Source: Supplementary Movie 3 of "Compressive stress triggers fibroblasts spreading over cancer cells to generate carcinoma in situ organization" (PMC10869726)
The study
The authors co-culture cancer cells and fibroblasts inside hollow, permeable, elastic alginate capsules, and test how spatial confinement and mechanical stress affect the arrangement of the two cell types.

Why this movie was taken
It follows cell dynamics around the onset of confluence, the stage when the growing cells fill the capsule. It is live two-photon imaging of an untreated co-culture of HT29 human colon cancer cells and NIH3T3 mouse fibroblasts. Fibroblasts express GFP (green); cancer cells are shown by the membrane dye FM 4-64 (red). The alginate shell is not labelled. Single panel, one optical slice at the equatorial plane, so cells can enter or leave the plane. The printed clock (hours:minutes) runs from 00:00 to 38:20 over 116 frames, which fits one frame per 20 min; the methods instead mention imaging every 30 min for 42 h. Scale bar 50 µm.

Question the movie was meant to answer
How do the positions and shapes of the fibroblast and cancer cell populations change, if at all, around confluence, and how do individual fibroblasts move?

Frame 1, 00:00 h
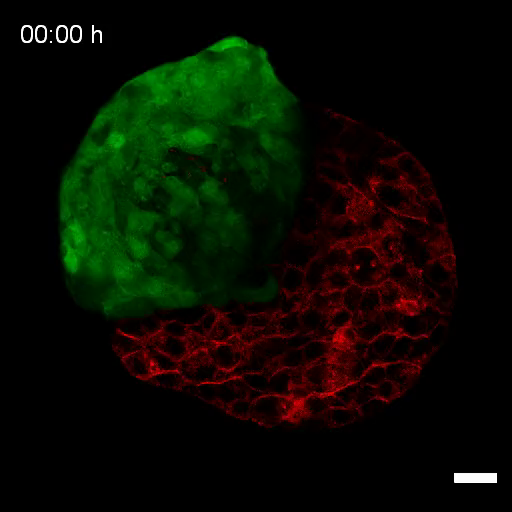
Two cell populations share one hollow alginate capsule, whose permeable wall passes nutrients and whose elasticity lets it push back once growing tissue presses on it. HT29 cells are epithelial and normally hold together through E-cadherin junctions; NIH3T3 fibroblasts are mesenchymal, contractile and motile, and generally adhere to one another through other cadherins. Such differences in adhesion and cortical tension can sort mixed cells into separate domains. The experiment asks whether that arrangement survives when free space runs out and compression begins.

At the start the two populations are already segregated, lying side by side with neither enclosing the other. The GFP-expressing fibroblasts form one compact mass roughly 300 µm across, so tightly packed that few individual outlines can be resolved, with some dim pockets inside. The HT29 cells form a cohesive, crescent-like domain cupping one side of it, their FM 4-64-stained membranes making a continuous network of rounded to flattened cells. The boundary is sharp, with no obvious fibroblasts scattered among the cancer cells in this plane. The aggregate's outline is angular at the fibroblast pole and indented where the domains meet, so the tissue has probably not yet been moulded against the whole unlabelled wall, consistent with a stage just before confluence.

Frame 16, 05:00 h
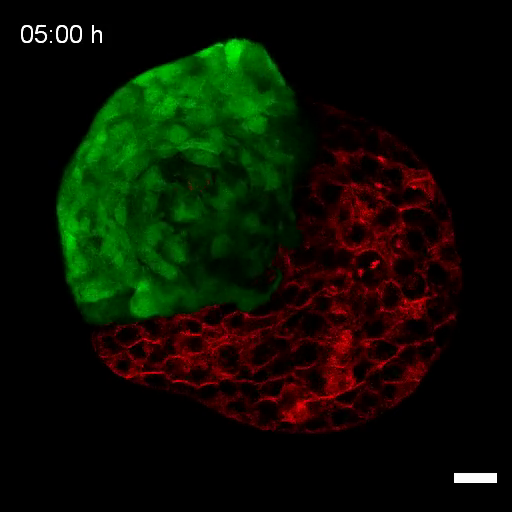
The HT29 domain is spreading along the flank of the fibroblast mass while the two populations stay segregated. Its tapered edge next to the fibroblasts advances roughly 20-25 µm over the 5 h, and its free margin swells more slightly. The membrane network stays continuous throughout, so the cells move as a cohesive sheet, probably driven by proliferation plus spreading into remaining free space. The adjacent fibroblast corner shifts outward with it and the boundary stays sharp, but the outline is still indented, so confluence is apparently incomplete.

Within their mass, the fibroblasts are restless. Cells near its outer edge change position and shape from one observation to the next, whereas an elongated interior cell keeps its identity for over 3 h and drifts only about 15 µm. By 05:00 several elongated cells lie in arcs around the persistent dim pocket, perhaps reflecting mutual alignment under actomyosin tension. Movement through the optical plane could account for some apparent rearrangement.

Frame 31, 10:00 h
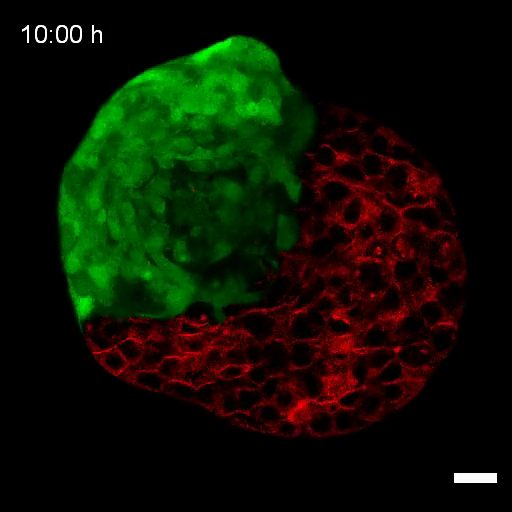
The fibroblasts are beginning to extend around the HT29 domain at both ends of the contact zone, while the two populations remain segregated. At the lower end, their blunt corner becomes a bright, thin tip along the outside of the cancer sheet. At the other end, a shoulder of fibroblasts fills in and advances about 15-20 µm toward the notch between the domains. Active migration along the periphery, perhaps guided by the wall, would explain this, though pushing by growth or cells entering the plane could contribute.

Between these ends, the fibroblasts gain no ground. A hooked process at the inner corner disappears, a short new one forms along the boundary, and rounded HT29-side profiles indent the fibroblast edge, making it scalloped.

Deeper inside, a rounded fibroblast in the dim pocket fades between about 06:40 and 07:40, and its remaining contrast is gone by 09:20, leaving that part of the pocket emptier, through exit from the plane, GFP loss or death. Around it, elongated cells form clearer concentric arcs; one above it barely moves. The cancer domain expands only modestly, and its outline stays indented.

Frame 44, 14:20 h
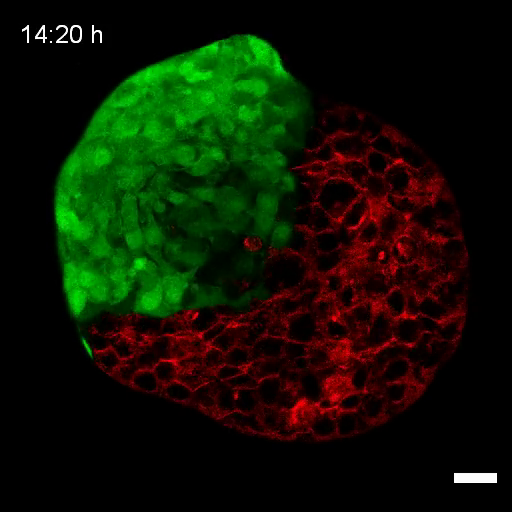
Fibroblasts continue probing along the outside of the HT29 domain, but their advance is neither steady nor equal at its two ends. At the lower end, the tip lengthens by 11:20, shortens by 12:00 and is less evident by 13:40, then a thin GFP-positive sliver appears about 35 µm beyond its 10:00 position. A projection through the depth of the same capsule shows it to be the tip of a tapered protrusion still joined to the mass above or below this plane, lying between the tumour and probably the wall. At the notch, a fine extension appears around 11:20-12:00 and is gone by 13:00, so the earlier shoulder advance has not continued in this plane.

Within the mass, fibroblast movement is mostly local: one bright cell changes from compact to ragged while staying within about 15 µm, and rounded neighbours partly fill a nearby dark gap.

From about 12:00, a round, granular FM 4-64-positive body becomes clear in the dim pocket. Its staining throughout, unlike the hollow HT29 outlines, suggests a dying cell, but a stray HT29 cell remains possible. The domains stay segregated and the outline indented.

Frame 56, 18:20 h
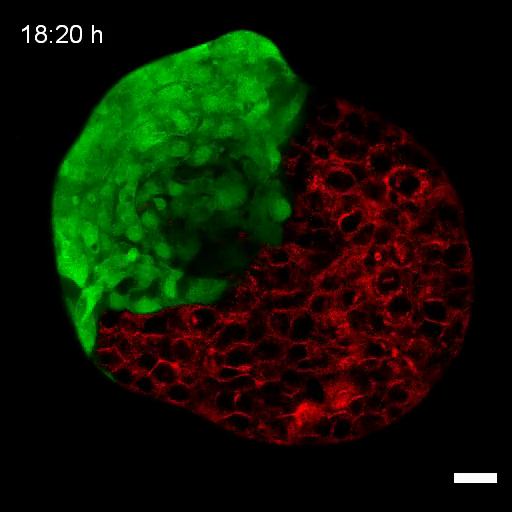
Fibroblasts have gained a firmer foothold around the outside of the HT29 domain. The GFP-positive sliver at the lower end thickens from 15:40 and by 16:20 is a spindle-shaped cell wedged beside the cancer cells. By 18:20 bright, elongated fibroblasts link it broadly to the mass, and a new thin edge lies roughly 40 µm farther along. At the notch, stretched fibroblasts gain little ground in this plane, yet a projection through the same capsule shows several branched arms reaching over the tumour surface from about 15:20, so the slice underestimates the spread.

At the inner corner, the fibroblast strip pulls back about 40 µm and HT29 membranes fill its place. Cancer growth pressure, fibroblast withdrawal or movement through the plane could each contribute.

Within the cancer domain, near the notch, a dark profile about 30 µm wide rounds into a smooth hollow of about 45 µm from 14:40, holds until 17:40 and is replaced by small profiles within 20 min. Its neighbours keep their places, so a simple shift of focus is unlikely; an emptying lumen or an unusually large rounded cell that divided are both possible.

The granular FM 4-64-positive body shrinks and fades, favouring a fragmenting dying cell. The whole aggregate swells by only about 4 µm per side, and both indentations remain.

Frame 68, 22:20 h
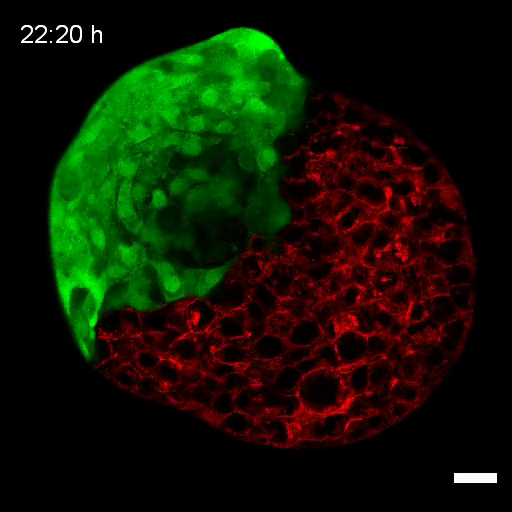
The fibroblasts hold their foothold around the lower end of the HT29 domain but do not extend it. The thin edge beyond their tip persists through 19:40, then recedes or leaves the plane by about 30 µm, so peripheral spreading remains intermittent there. A projection through the same capsule shows that arms on the notch side meanwhile keep lengthening over the tumour surface outside this plane. Behind the lower tip, elongated fibroblasts surround a rounded GFP-negative space from 19:00; this could be a fluid gap or a non-expressing cell, since no HT29-like membrane outlines it.

Deeper in, a curved fibroblast beside the dim pocket stays nearly in place for over 3 h, while below it cells draw into a smooth, concave rim, perhaps under contractile tension. At the inner corner, HT29 cells gain roughly another 20 µm.

Within the cancer domain, a second rounded hollow, 45-50 µm across its rim, appears between 20:20 and 20:40 where a smaller dark profile had been, and persists. Like the earlier one, it is too large for a typical HT29 cell and may be a lumen or an unusually large rounded cell. The aggregate expands only about 4 µm per side; segregation and both indentations remain.

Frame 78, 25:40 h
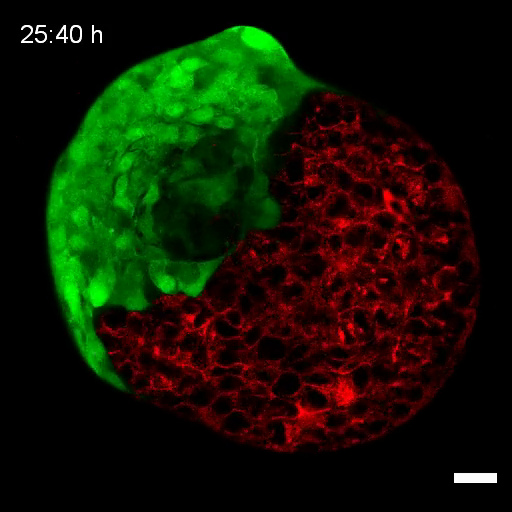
The fibroblasts are now extending around the HT29 domain from both ends. At the lower end, their tip gains about 35-40 µm by 23:00, then about 20 µm more by 25:40. The initial jump probably includes a flattened process entering the plane, but this time the extension persists, thickens and is packed with elongated cells as the GFP-negative space behind it closes to narrow gaps. At the notch, a thin fibroblast sheet now bridges onto the cancer domain. Beyond it, a faint GFP-positive sliver lies along the tumour's outer margin from about 24:00, strengthens by 25:00 and fades again by 25:40; it is probably an arm lying mostly outside this plane, like the sliver that preceded lower-end spreading.

Along the inner interface, by contrast, fibroblasts retreat up to about 25 µm and form rounded lobes. One rounded cell beside the darkening pocket elongates, consistent with alignment under tension.

The large HT29 hollow becomes three-cornered at 23:00 and is gone by 23:20, replaced by several small membrane-bound profiles between membrane-rich patches that were already beside it. Surrounding cells keep their places, which argues against a change of plane. A lumen may have emptied and collapsed, or an unusually large rounded cell may have divided.

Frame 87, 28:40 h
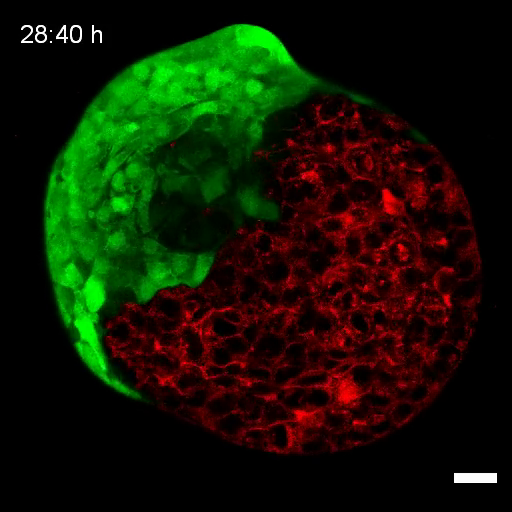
The fibroblasts strengthen their encirclement from both ends while losing contact area along the inner interface. At the lower end, the tip gains about 25 µm, nearly all by 27:20, then stalls. A bright fibroblast becomes prominent at the bend from 26:40, and by 28:40 the arm behind it consists of spindle-shaped cells aligned along the margin, consistent with migration along the wall. The notch end now moves faster: the thin covering lengthens by about 55 µm over the tumour margin, and a separate GFP-positive segment lies ahead of it, well over 100 µm beyond the notch. These are probably parts of one branched fibroblast sheet crossing the plane.

Meanwhile, the fibroblast strip linking the inner lobe to the mass above it disappears, leaving the lobe isolated in this plane. FM 4-64-positive membranes reach roughly 35-40 µm farther into that region, so HT29 invasion, fibroblast withdrawal or out-of-plane movement could contribute. Above the pocket, elongated fibroblasts form a clearer arc, suggesting alignment under tension. The aggregate grows only about 3 µm per side and stays indented, so reshaping outpaces expansion.

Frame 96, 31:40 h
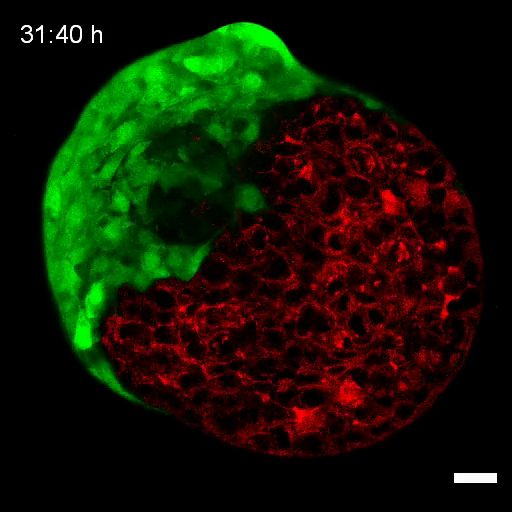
The fibroblasts creep farther around the lower end of the HT29 domain, but in a burst: the tip stays nearly still until about 30:40, then a thin leading edge gains roughly 25-30 µm by 31:40. Behind it, the bright fibroblast at the bend stays almost in place and becomes compact, while the arm ahead of it dims. This could be rear retraction and thinning of the arm, although rounding before division or a change in optical plane is possible. Past the notch, the covering lengthens by about 20 µm. The separate segment ahead slides about 20 µm along the margin by 30:20, then fades within 40 min as a fainter one appears roughly 50 µm farther on, more likely a neighbouring part of the arm meeting the plane than one cell moving that fast.

Along the inner interface, HT29 cells gain up to 20 µm. A dark gap opens at their corner near the bend by 29:40-30:00 and is then mostly occupied by HT29 membranes, suggesting that fibroblasts withdrew before cancer cells filled the space. The isolated fibroblast lobe draws in about 15 µm and rounds, consistent with lost adhesion and cortical tension. Growth remains about 3 µm per side.

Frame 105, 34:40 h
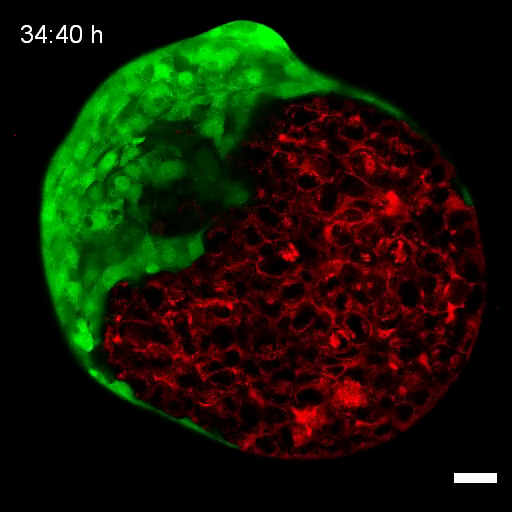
The fibroblasts make their fastest sustained advance around the HT29 domain so far. At the lower end, a thin GFP-positive edge progresses in steps, finishing about 100 µm beyond its 31:40 position, roughly 30-35 µm/h. Although out-of-plane parts may contribute, its successive extension supports migration between tumour and wall. Behind it, the arm thins almost to a strand near the bend, where a dark gap opens, as if leading cells were pulling away faster than others follow. The compact bend cell becomes ragged without visibly dividing, which weakens the rounding-for-division idea.

From the notch, the fibroblast covering thickens and extends about 30 µm. Farther on, the faint GFP-positive segment that appeared shortly before 31:40 strengthens and lengthens from about 32:00 but moves only some 10-15 µm along the margin, so it is mainly settling into this plane rather than advancing with the lower edge.

Along the inner interface, the lower fibroblast lobe withdraws roughly 15-20 µm and HT29 membranes occupy its place; its scalloped edge smooths, consistent with interfacial tension. Above, a fibroblast tongue extends back toward the dimming, isolated lobe. Overall growth remains only 2-3 µm per side, so encirclement mainly reflects rearrangement.

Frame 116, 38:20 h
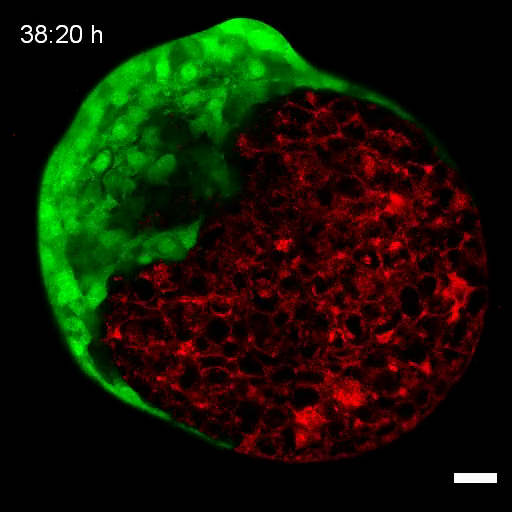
The fibroblasts now mostly consolidate their encirclement. At the lower end, the leading edge gains about 10 µm by 36:40, then slips back or leaves the plane, ending with no net advance. Behind it, GFP-positive cells thicken the strand at the bend into a continuous arm, so followers have probably caught up, and the arm did not break. A dark space remains between this arm and the HT29 cells. Past the notch, the covering still lengthens, as a faint film that gains roughly 45 µm by 36:00 and nearly meets the segment ahead of it, while that segment fades, probably out of plane.

Along the inner interface, HT29 membranes gain roughly 10-20 µm as the lower fibroblast lobe narrows and the isolated lobe dims and draws back. Cells bordering the pocket also fade, whereas one elongated fibroblast stays in place. A membrane-rich patch grows near the far HT29 margin, perhaps debris between cells.

Growth is again about 3 µm per side. By the end the indentations persist and enclosure is incomplete in this plane: segregation has been maintained, but the fibroblasts have shifted from a side-by-side mass toward a partial peripheral shell.

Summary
HT29 cells and NIH3T3 fibroblasts share one elastic capsule, and probable differences in adhesion and cortical tension keep them in separate domains. At 00:00 they lie side by side: a compact GFP-positive mass against a cohesive, crescent-like cancer domain. Until about 14:20 fibroblasts only probe along the tumour's outer margin, while HT29 cells spread as a continuous sheet. A spindle-shaped foothold forms at the lower end by 16:20-18:20. From about 22:20 fibroblasts extend around both ends, fastest at the lower end between 31:40 and 34:40 (about 100 µm in 3 h), and the lower edge lies roughly 200 µm farther along by 38:20. Meanwhile, the inner interface shifts toward the fibroblasts, by about 100 µm or more in places. From 10:00 to the end the HT29 cross-section grows by about half, whereas the GFP-positive area in this plane falls by nearly a tenth. The whole cross-section grows at a steady rate, about 1,400 µm²/h, and widens by about 60 µm. Cancer growth therefore fills the centre while fibroblasts thin and spread outward, probably by migration along the wall. A projection through the same capsule (Supplementary Movie 4) shows branched arms covering much of the tumour surface outside this plane from about 15:20, with the projected GFP-positive area roughly doubling overall. Enclosure remains incomplete at the end.

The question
The movie answers this well for the populations and partly for single cells. The populations stay segregated, but the fibroblasts change from a compact neighbouring mass (00:00) to a crescent with thin peripheral arms (31:40, 38:20), while the cancer domain fills out toward a rounder shape. Individual fibroblasts move unevenly: some interior cells stay within about 15 µm for hours, others rearrange locally, and peripheral cells elongate along the margin and advance in bursts with pauses and retreats (14:20, 22:20, 31:40). Confluence cannot be timed here, because the wall is unlabelled, indentations persist and growth does not slow. Two companion movies bear on the cause. With the wall visible, a fibroblast cap in another capsule also thins into a rim around the tumour after the aggregate's outline has smoothed (Movie 1). After capsule removal, spread fibroblasts draw back into a compact mass within about 10 h (Movie 2). This suggests that confinement or contact with the wall sustains the spreading. In free spheroids, cancer-associated fibroblasts tend to gather in the core of epithelial-like tumours (PMC13684131), so a peripheral shell is not simply what sorting by tension would predict. Each movie follows one aggregate, without a matched unconfined control, and dense labelling prevents full tracking.

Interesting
1. The lower fibroblast arm thins nearly to a strand at 34:40, then thickens by 38:20. Leading cells may outrun adhesive followers, which then catch up. Moderately confident; out-of-plane motion could contribute. Sparse nuclear labelling with 3D tracking, and blocking N-cadherin or myosin, would test this.

2. The fibroblast core becomes dim relative to the periphery. Peripheral GFP about doubles by 28:40, while the core brightens until about 18:20 and then declines, its lower pocket losing roughly three quarters of its signal; an FM 4-64-positive body also breaks up there after 14:20. Hypoxia, death or recruitment of cells to the periphery could explain it. Low to moderate confidence; light loss in depth or cells leaving the plane are alternatives. Hypoxia and caspase reporters, with z-stacks, would distinguish these.

3. Two rounded hollows, each roughly 45-50 µm wide, form in the HT29 domain (14:40-17:40 and 20:40-23:00), last 2-3 h and give way to small profiles within about 20 min, while their neighbours stay put. They could be lumens that empty, or unusually large rounded cells that divide, the second perhaps three ways. Low confidence between these; a change of plane is less likely. Nuclear and apical labels with a fluid tracer would tell them apart.

